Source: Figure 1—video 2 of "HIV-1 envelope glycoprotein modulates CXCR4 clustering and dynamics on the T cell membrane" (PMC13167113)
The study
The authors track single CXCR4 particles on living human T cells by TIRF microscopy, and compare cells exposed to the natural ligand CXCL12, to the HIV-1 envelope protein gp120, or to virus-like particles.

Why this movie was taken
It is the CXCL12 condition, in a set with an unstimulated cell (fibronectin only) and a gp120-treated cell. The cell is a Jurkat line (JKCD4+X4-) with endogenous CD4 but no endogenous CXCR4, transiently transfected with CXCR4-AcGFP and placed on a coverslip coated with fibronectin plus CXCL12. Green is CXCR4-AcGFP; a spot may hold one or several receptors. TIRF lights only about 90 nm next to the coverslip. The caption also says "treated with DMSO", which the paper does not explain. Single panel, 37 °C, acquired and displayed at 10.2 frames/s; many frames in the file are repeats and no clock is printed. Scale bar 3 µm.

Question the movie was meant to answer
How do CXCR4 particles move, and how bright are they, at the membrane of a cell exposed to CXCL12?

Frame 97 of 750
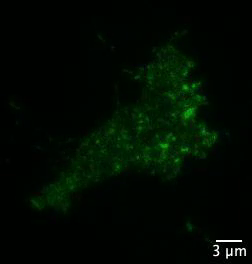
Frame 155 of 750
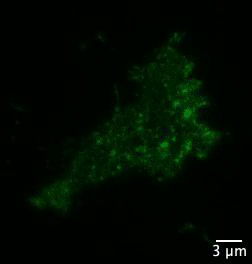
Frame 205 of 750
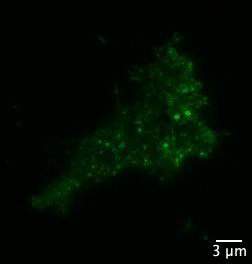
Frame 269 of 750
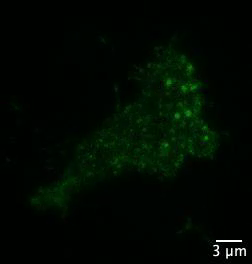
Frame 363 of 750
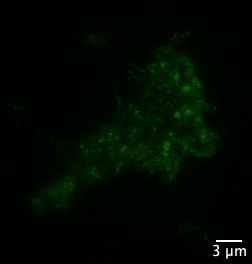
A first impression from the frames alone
A micrometre-sized CXCR4 accumulation lengthens into a bar and resolves into two rounded bodies that then stay neighbours. Frames: a single bright patch (171) becomes a two-lobed bar (193), then two compact rounded bodies (205, 214). They move apart, come partly back and keep a similar spacing for many frames. Established: CXCR4 can be internalized into endosomes, and endosomes can divide or part. Inference: this looks more like one compartment dividing, or two docked vesicles separating, than a nanocluster dispersing into single receptors. The partial spring-back suggests a tether or an elastic cortical cage. If so, the brightest 'particles' in such recordings may be sub-membrane compartments, which would affect brightness-based receptor counts. Two vesicles that were always separate but unresolved would look the same.

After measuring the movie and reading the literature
One large CXCR4 patch parts into two
In one T cell exposed to CXCL12, the brightest patch of the receptor CXCR4 became a bar and then two rounded bodies within about two seconds; whether it divided or two touching bodies parted, and whether they lie in or just under the surface membrane, is untested.

No test here can say whether these bodies lie in the plasma membrane or beneath it, or whether one divided: that needs a surface-only label, an endosome marker and raw data. What follows rests on one event in one cell.

CXCL12 makes T cells take in CXCR4; the paper's flow cytometry shows surface receptor falling to about 30% in ten minutes. Its TIRF movies are nevertheless described as receptors diffusing in the membrane, with brightness converted to receptor number.

The described event is real. A patch over a micrometre long sits near the margin from the first frame. It becomes a bar and then two rounded bodies. Fitted separation goes from 0.57 to 1.63 µm in about 1.8 s, returns to 1.31 µm for eight seconds and later reaches 2.4 µm. Summed light shows no jump at the parting (medians about 8,300 and 8,400), some 25 times a median small spot, though it falls about 16% afterwards, more than the cell as a whole.

One new measurement bears on location. The left body dims by nearly half for about two seconds and returns in place, while its surrounding ring falls about 11% and the right body does not dim. A body moving off the glass would do this; so would a local lift of membrane. Against a clean reading, another body dimmed at about the same time without recovering. I put sub-membrane vesicles at about 70%.

Origin is open. Two-body fits win in all ten frames from 181 to 199 and weakly in six of six at 165-175, but one ellipse is enough in most earlier frames and again at 177-179. The axis appears to turn, yet the patch is nearly round then, and the two lobes exchange brightness, which two constant bodies should not do. I give two touching bodies parting 42% and division 35%.

The tether is not supported: only one body moved back, by 0.3 µm, an unrelated pair also holds steady spacing, and the pair drifts apart.

Five other movies were opened but not searched event by event; no second separation was verified. Large bright bodies are as frequent in a gp120-VLP cell and occur in unstimulated ones, so no ligand effect can be claimed. The passages and the three figure images opened do not report the event; Figure 1 supplement 4 was read by caption only. The nearest paper opened is the same lab's CXCR4 tracking study. Endosomes docking and dividing are known. What is left is one example and a caution: whether such bodies were tracked and counted is not stated.

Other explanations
(1) One compartment dividing, about 35%. FOR: one ellipse is enough in most earlier frames; then bar, then two; no jump in summed light. AGAINST: two pre-existing bodies give the same light; no neck is resolved; weak two-body preference at 165-175.
(2) Membrane folds, ruffle bases, glass contacts or large surface clusters, about 20%. FOR: beside a moving margin; raised background around the right body; local lift of membrane would also give reversible dimming; another body dimmed at about the same time. AGAINST: compact for many seconds; the left body's surrounding ring hardly changed.
(3) Compression, display or repeated-frame artefact, about 3%. AGAINST: separation persists over hundreds of frames.
Tether or elastic cage as the cause of staying near: not supported. The return is one 0.3 µm step of one body; jitter SD 0.06 µm over 243-363 is not special, since an unrelated pair holds 4.6 µm with SD 0.12 µm over a longer window; the pair later reaches 2.4 µm.

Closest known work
Nearest opened: PMC11383527 (passages), same lab, CXCR4-AcGFP, SPT-TIRF, CXCL12; treats nanoclustering and internalisation aggregates as independent; no splitting of a large body in the passages read. PMC4217495 (passages): TIRF at 10 Hz of receptors delivered from endosomes, with persistent events clustered >4 s; neurons, pH-sensitive tag, no parting of two bodies. Seen only in search results, not opened: PMC9274145 (endosome bud fission), PMC9359993 (kiss-and-run of Rab5 vesicles), PMC4065074 (CXCR4 trafficking in mesenchymal stem cells), PMC6763463 (T cell receptor recycling through Rab5-Rab11). Left as new: only one described instance in a CXCR4 T cell TIRF movie. Eight searches, not exhaustive.

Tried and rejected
Mis-indexed printout in a check discarded (re-read). Hollow-ring reading: averaged profiles flat-topped at most. Automatic tracks in a check partly jumped between objects, including the left body's; only a stable pair is used. Light conservation as proof of division: rejected, both readings predict it. Axis rotation as proof of two bodies: downgraded, since lobe fluxes exchange and the patch is near round. Ligand dependence: rejected, one cell each. Receptor number from flux: rejected, 8-bit scaled video without monomer calibration.

